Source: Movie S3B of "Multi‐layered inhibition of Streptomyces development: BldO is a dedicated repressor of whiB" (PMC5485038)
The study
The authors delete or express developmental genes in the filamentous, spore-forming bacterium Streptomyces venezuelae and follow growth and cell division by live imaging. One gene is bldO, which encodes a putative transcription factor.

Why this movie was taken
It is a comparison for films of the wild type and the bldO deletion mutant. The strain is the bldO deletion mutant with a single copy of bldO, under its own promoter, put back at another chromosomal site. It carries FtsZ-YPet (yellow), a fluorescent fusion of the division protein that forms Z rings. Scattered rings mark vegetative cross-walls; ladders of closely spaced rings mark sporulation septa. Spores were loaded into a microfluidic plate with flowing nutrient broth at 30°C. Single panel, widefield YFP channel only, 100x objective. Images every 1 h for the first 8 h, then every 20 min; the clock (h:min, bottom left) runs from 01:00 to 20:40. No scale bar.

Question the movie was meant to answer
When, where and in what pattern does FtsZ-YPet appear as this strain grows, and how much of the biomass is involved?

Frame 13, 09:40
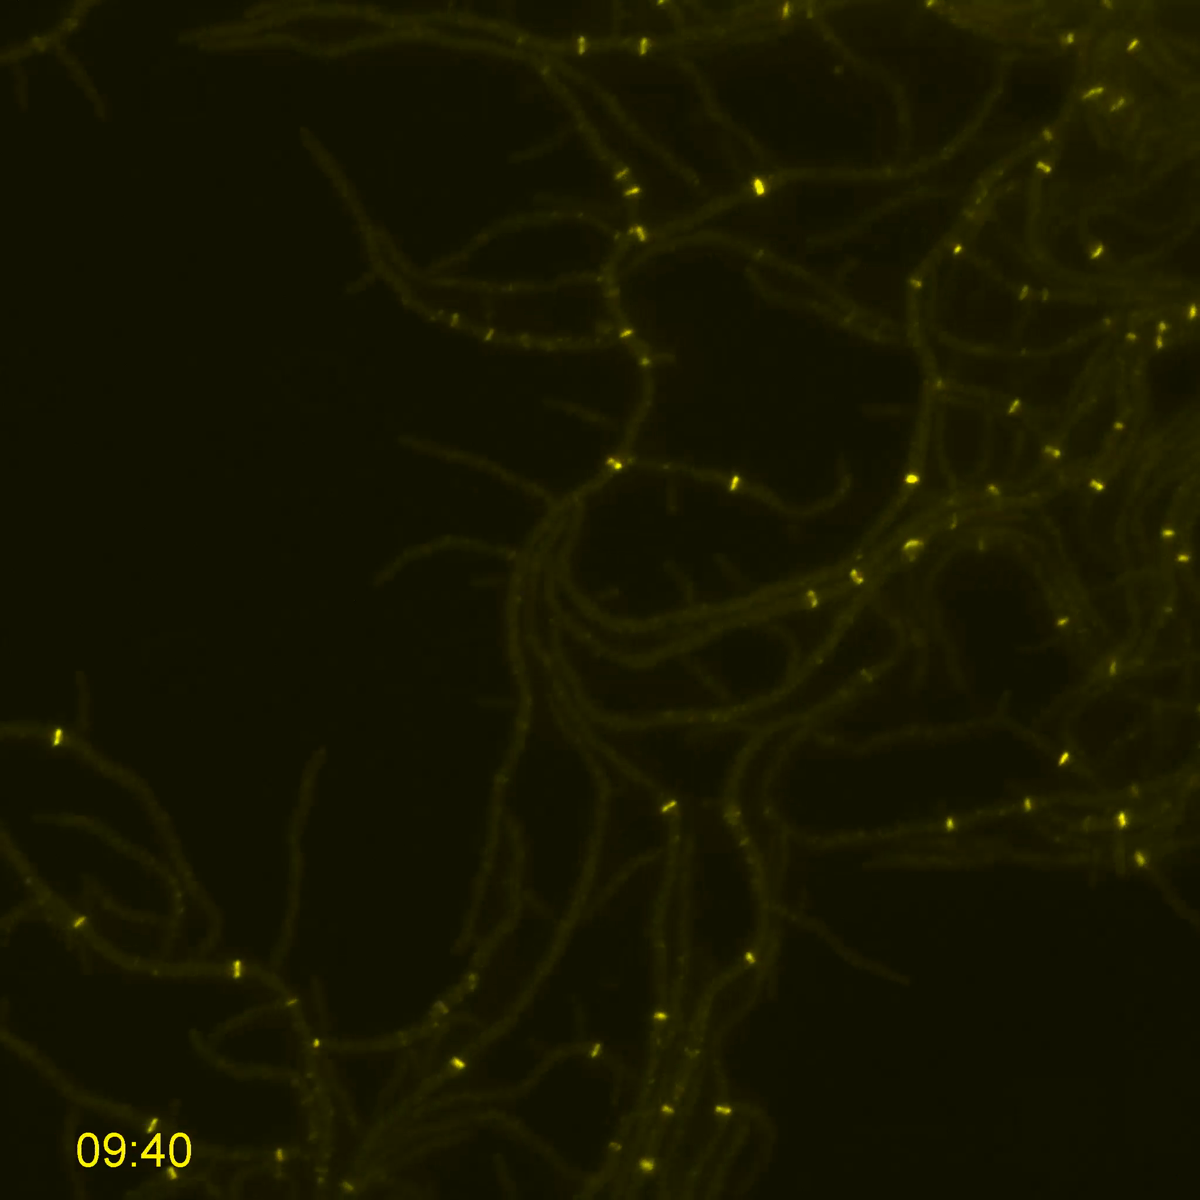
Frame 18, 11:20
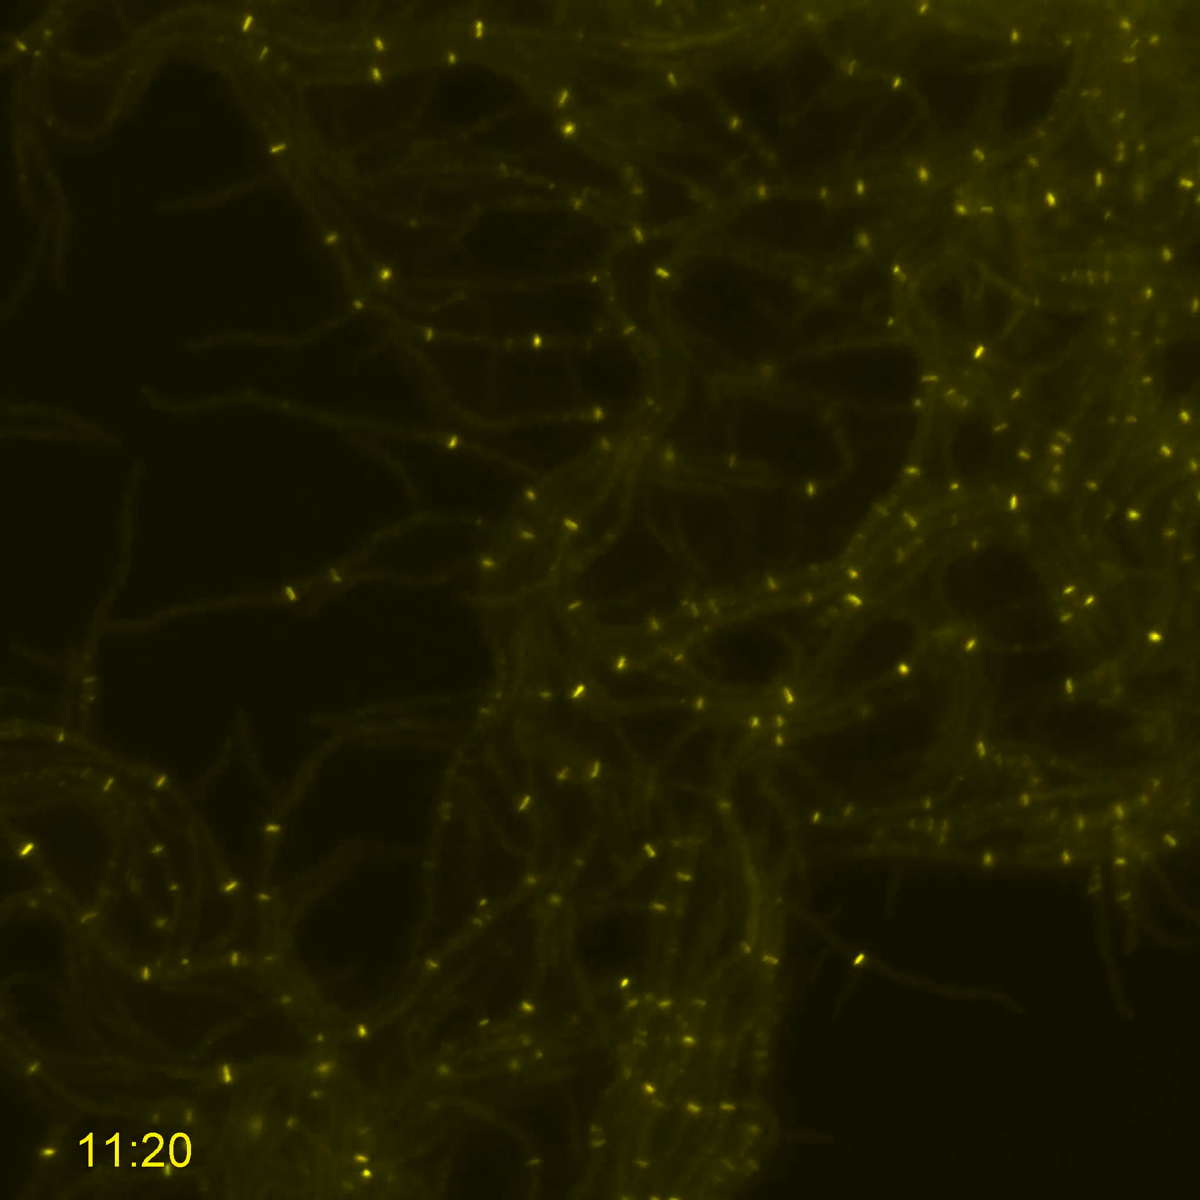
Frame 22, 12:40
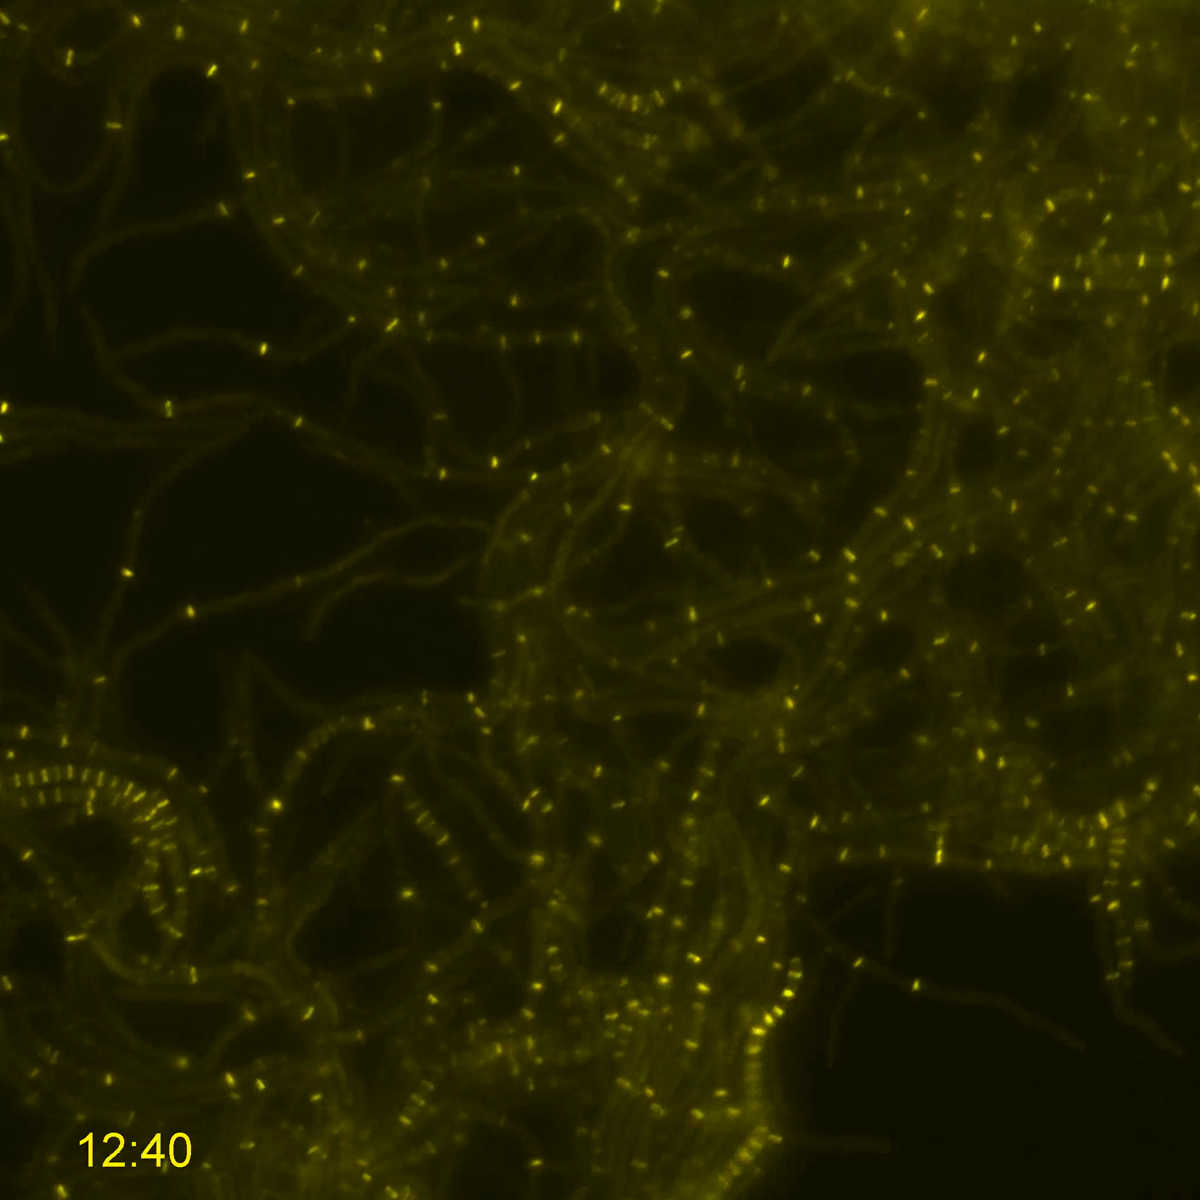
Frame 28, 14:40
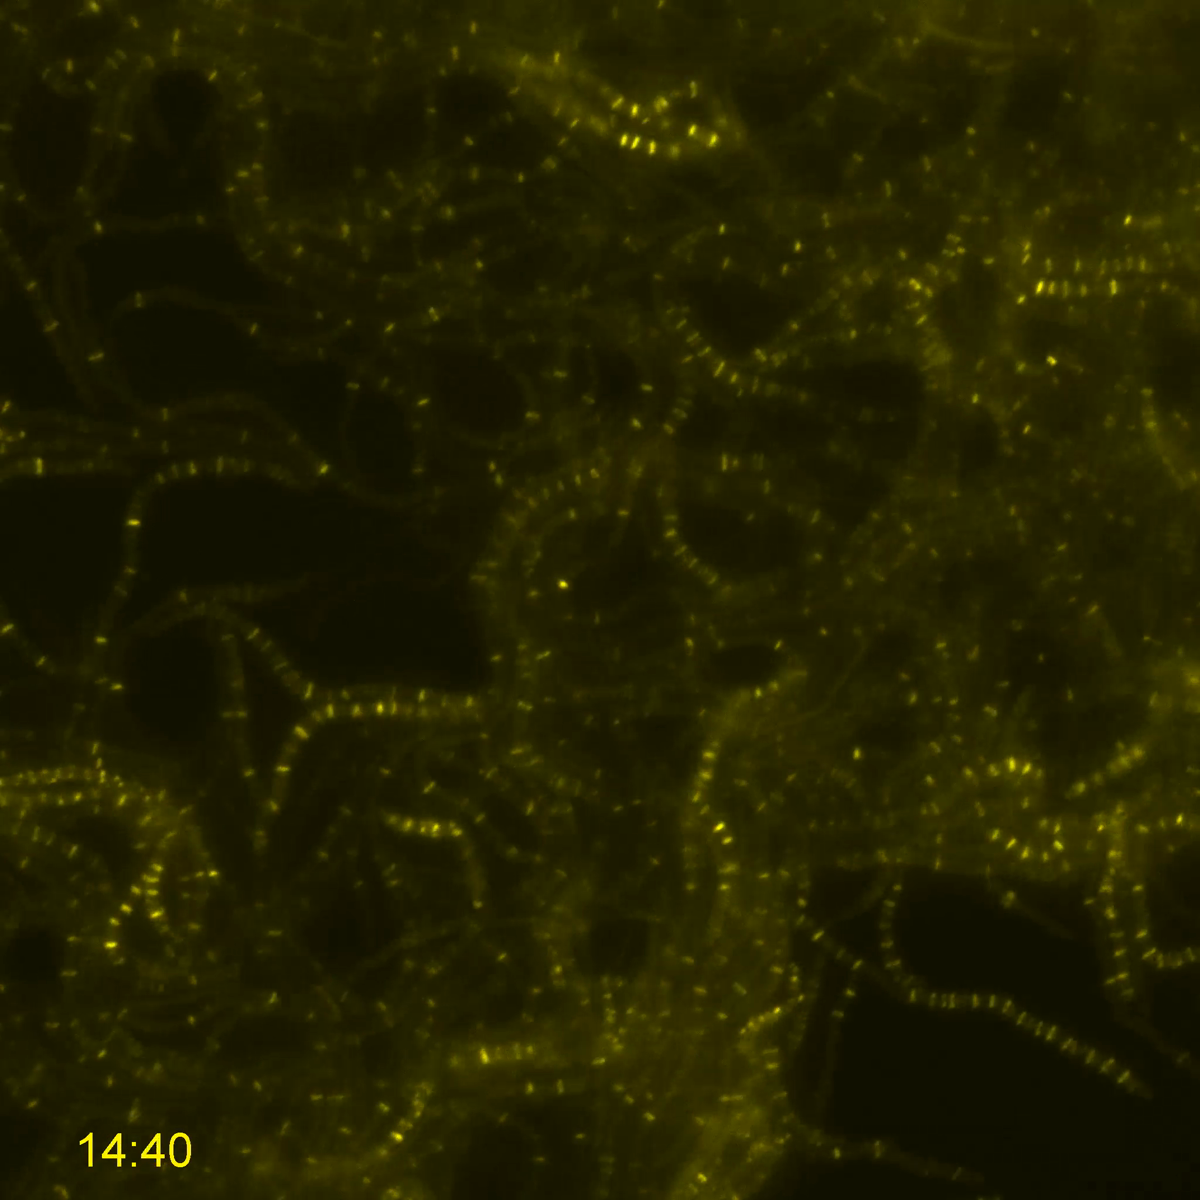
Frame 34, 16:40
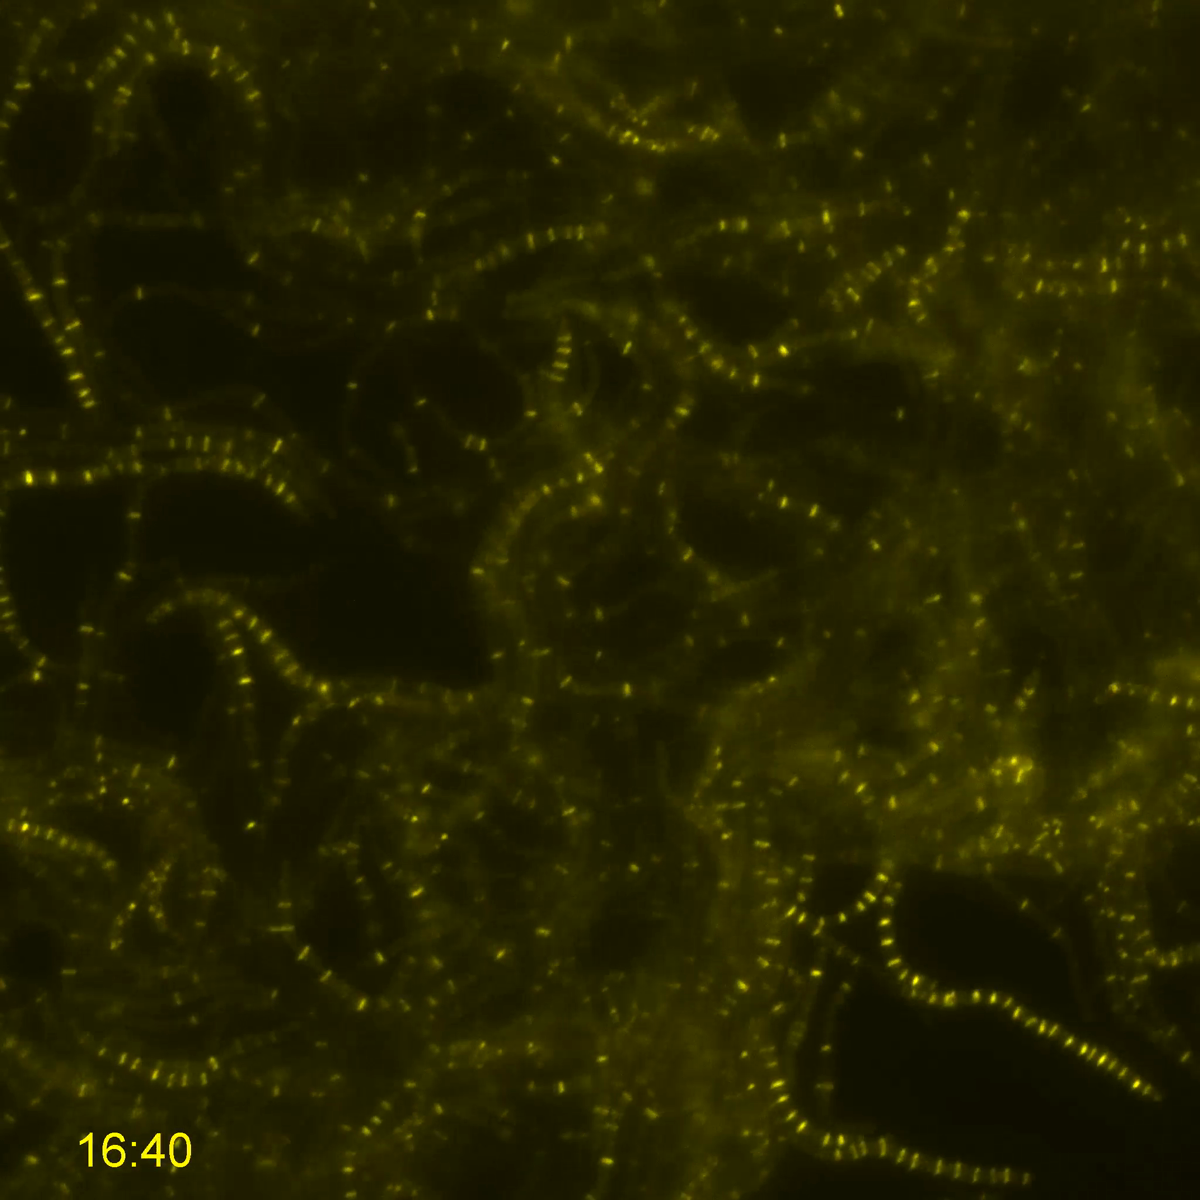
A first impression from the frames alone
A faint row of FtsZ bars seems to resolve to one or two bright rings, then a ladder appears at the same spot. At about 10:40-11:00 a short row of faint, close bars lies here. By 11:40 one bright ring dominates. By 12:00 a second bright ring sits beside it, and the pair persists to 12:40. From 13:20 a curved ladder occupies about the same place and brightens to 15:40. Note 4 read the early row as a cross-wall site condensing. The later ladder weakens that reading: the hypha may have made an early, abortive multi-ring state, fallen back to one or two rings, and committed later. If so, the vegetative and sporulation modes could be reversible early on, with competition between rings for limited FtsZ. Overlapping hyphae could also produce the sequence by chance.

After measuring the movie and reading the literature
Faint division spots precede one bright ring
In this filamentous bacterium, some bright rings of the division protein are preceded by faint spots or a faint pair of bars 20 minutes earlier, and at the reported place the main bright ring and the later ladder very probably lie in different overlapping filaments.

What could not be settled comes first: the hypha that held the early faint row could not be traced, and no film here is fast enough to test ring competition.

The sequence the first reader described exists, but very probably joins at least two hyphae. Three very faint FtsZ foci appear at 10:40, a bright ring (R1) by 11:20, a second (R2) by 12:00, and a curved row of rungs from 13:00-13:20. The transmitted-light film of the same field, Movie S3A, shows stacked, bending hyphae there. R1 stays still, while R2 drifts about 12 px in step with the neighbouring ladder rung, so the R1-R2 gap halves. R1 is thus very probably outside the ladder hypha. R2 may be inside it, which leaves part of the reader's idea open.

A lone hypha in the gap below gives an unobstructed comparison. Three of its 4 early rings had a faint precursor: a doublet, two weak foci, or a broad band. All four rings persisted, and from about 14:00 a ladder filled mainly the apical part. Some faint foci came to nothing. The site of the lost bar later carried a faint rung and two cross-wall sites joined the ladder, but rungs are so dense that this is weak evidence. Across sparse zones, 12 of 45 new rings had at least two faint foci nearby one frame before, against 6% of control points; 33 did not, and the same test failed to discriminate in the bldO mutant movie. So a faint precursor is seen for some rings, not shown for all.

One element survives as an observation. In 3 clear cases among 15 isolated pairs two bars became one, with the survivor about five times brighter; a fourth was weak. The whiB-overexpression movie gave 1 of 17, the bldO mutant 0 of 9. In 3 of the 15 both members vanished. In the best case total local FtsZ rose 2.7-fold and the initially brighter bar lost, so competition for limited FtsZ is not shown; independent turnover fits as well.

The source paper describes scattered rings and ladders only. The nearest paper opened, PMC4990651, already reports transitory FtsZ spots that mature into rings in young S. coelicolor hyphae; foci before complete rings and condensation of a wide zone are also known. This is a new case of a known kind. Filming doublets every 1-2 min with a membrane dye, in strains with different ftsZ expression, would decide whether neighbours compete.

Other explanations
1. Abortive early sporulation state, later recommitted (first reader): about 7%. FOR: R2 travels with the ladder rungs, so R2 and the ladder may share a hypha; early rings sit at later ladders more often than random points; the row's 9-10 px spacing falls at the tight end of ladder gaps in the lone hypha (8-28 px, median about 14, frame 32), so spacing does not exclude it. AGAINST: the row is about 10 times dimmer than the rings that follow and is regular in one frame only; like precursors are seen before plain cross-walls; R1 is very probably in another hypha. No marker of sporulation was imaged.
2. Overlap only, with row, rings and ladder all unrelated: about 13%. FOR: crossing hyphae, 12-20% random co-location. AGAINST: precursor-to-ring recurs in the lone hypha.
3. Competition for limited FtsZ, as mechanism of doublet loss: untested, about 30%, compatible with the best explanation. FOR: three clear cases, heights 23/17 to 116, 31/23 to 155, 21/18 to 103. AGAINST: summed local signal rose from 496 to 1344, so simple transfer from loser to winner is not enough; in that case the initially brighter bar lost; S2B gave 0 of 9. Independent turnover fits equally well.
4. Focus, drift, compression or saturation: under 3% for the lone-hypha events, but low signal and compression limit the three-focus row.

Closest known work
Nearest opened: PMC4990651 (passages). In young S. coelicolor hyphae Z-ring formation begins with dynamic spiral-like FtsZ, seen as transitory spots that ultimately form Z-rings; rings vanish once septa are complete; closely spaced Z-ladders occur in early growth. Same: faint spots before vegetative rings. Left as new: S. venezuelae, and a few two-bar states that become one ring; no passage read describes those.
PMC2625393 (passages): multiple foci in one septal plane before complete rings in sporogenic hyphae; not along the hypha.
PMC8079713 (passages): in B. subtilis a wide, diffuse FtsZ zone condenses to one ring; same kind of process.
PMC8748795 and PMC7968930 (passages): S. venezuelae FtsZ-YPet kymographs of sporulation rings; not cross-wall precursors.
PMC4852455 (passages): timing of ring ladders in S. venezuelae.
Not opened: Grantcharova 2005 (PMC1082811), on FtsZ assembly dynamics, was unavailable and may be closer still.

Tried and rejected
The low-threshold foci count was uninformative: 78% of control points passed; replaced by stricter thresholds with a control. The stricter count worked in the main movie but not in S2B. Random points in the co-location test were not limited to hyphae, so it overstates the excess for early rings. The pair finder includes noise and single rings split in two; only events clear by eye are relied on. Dense zones were excluded from it. Another site (x 905-950, y 820-840, frames 18-22) fits the stated times less well. Tracing the early row's own hypha in transmitted light failed.

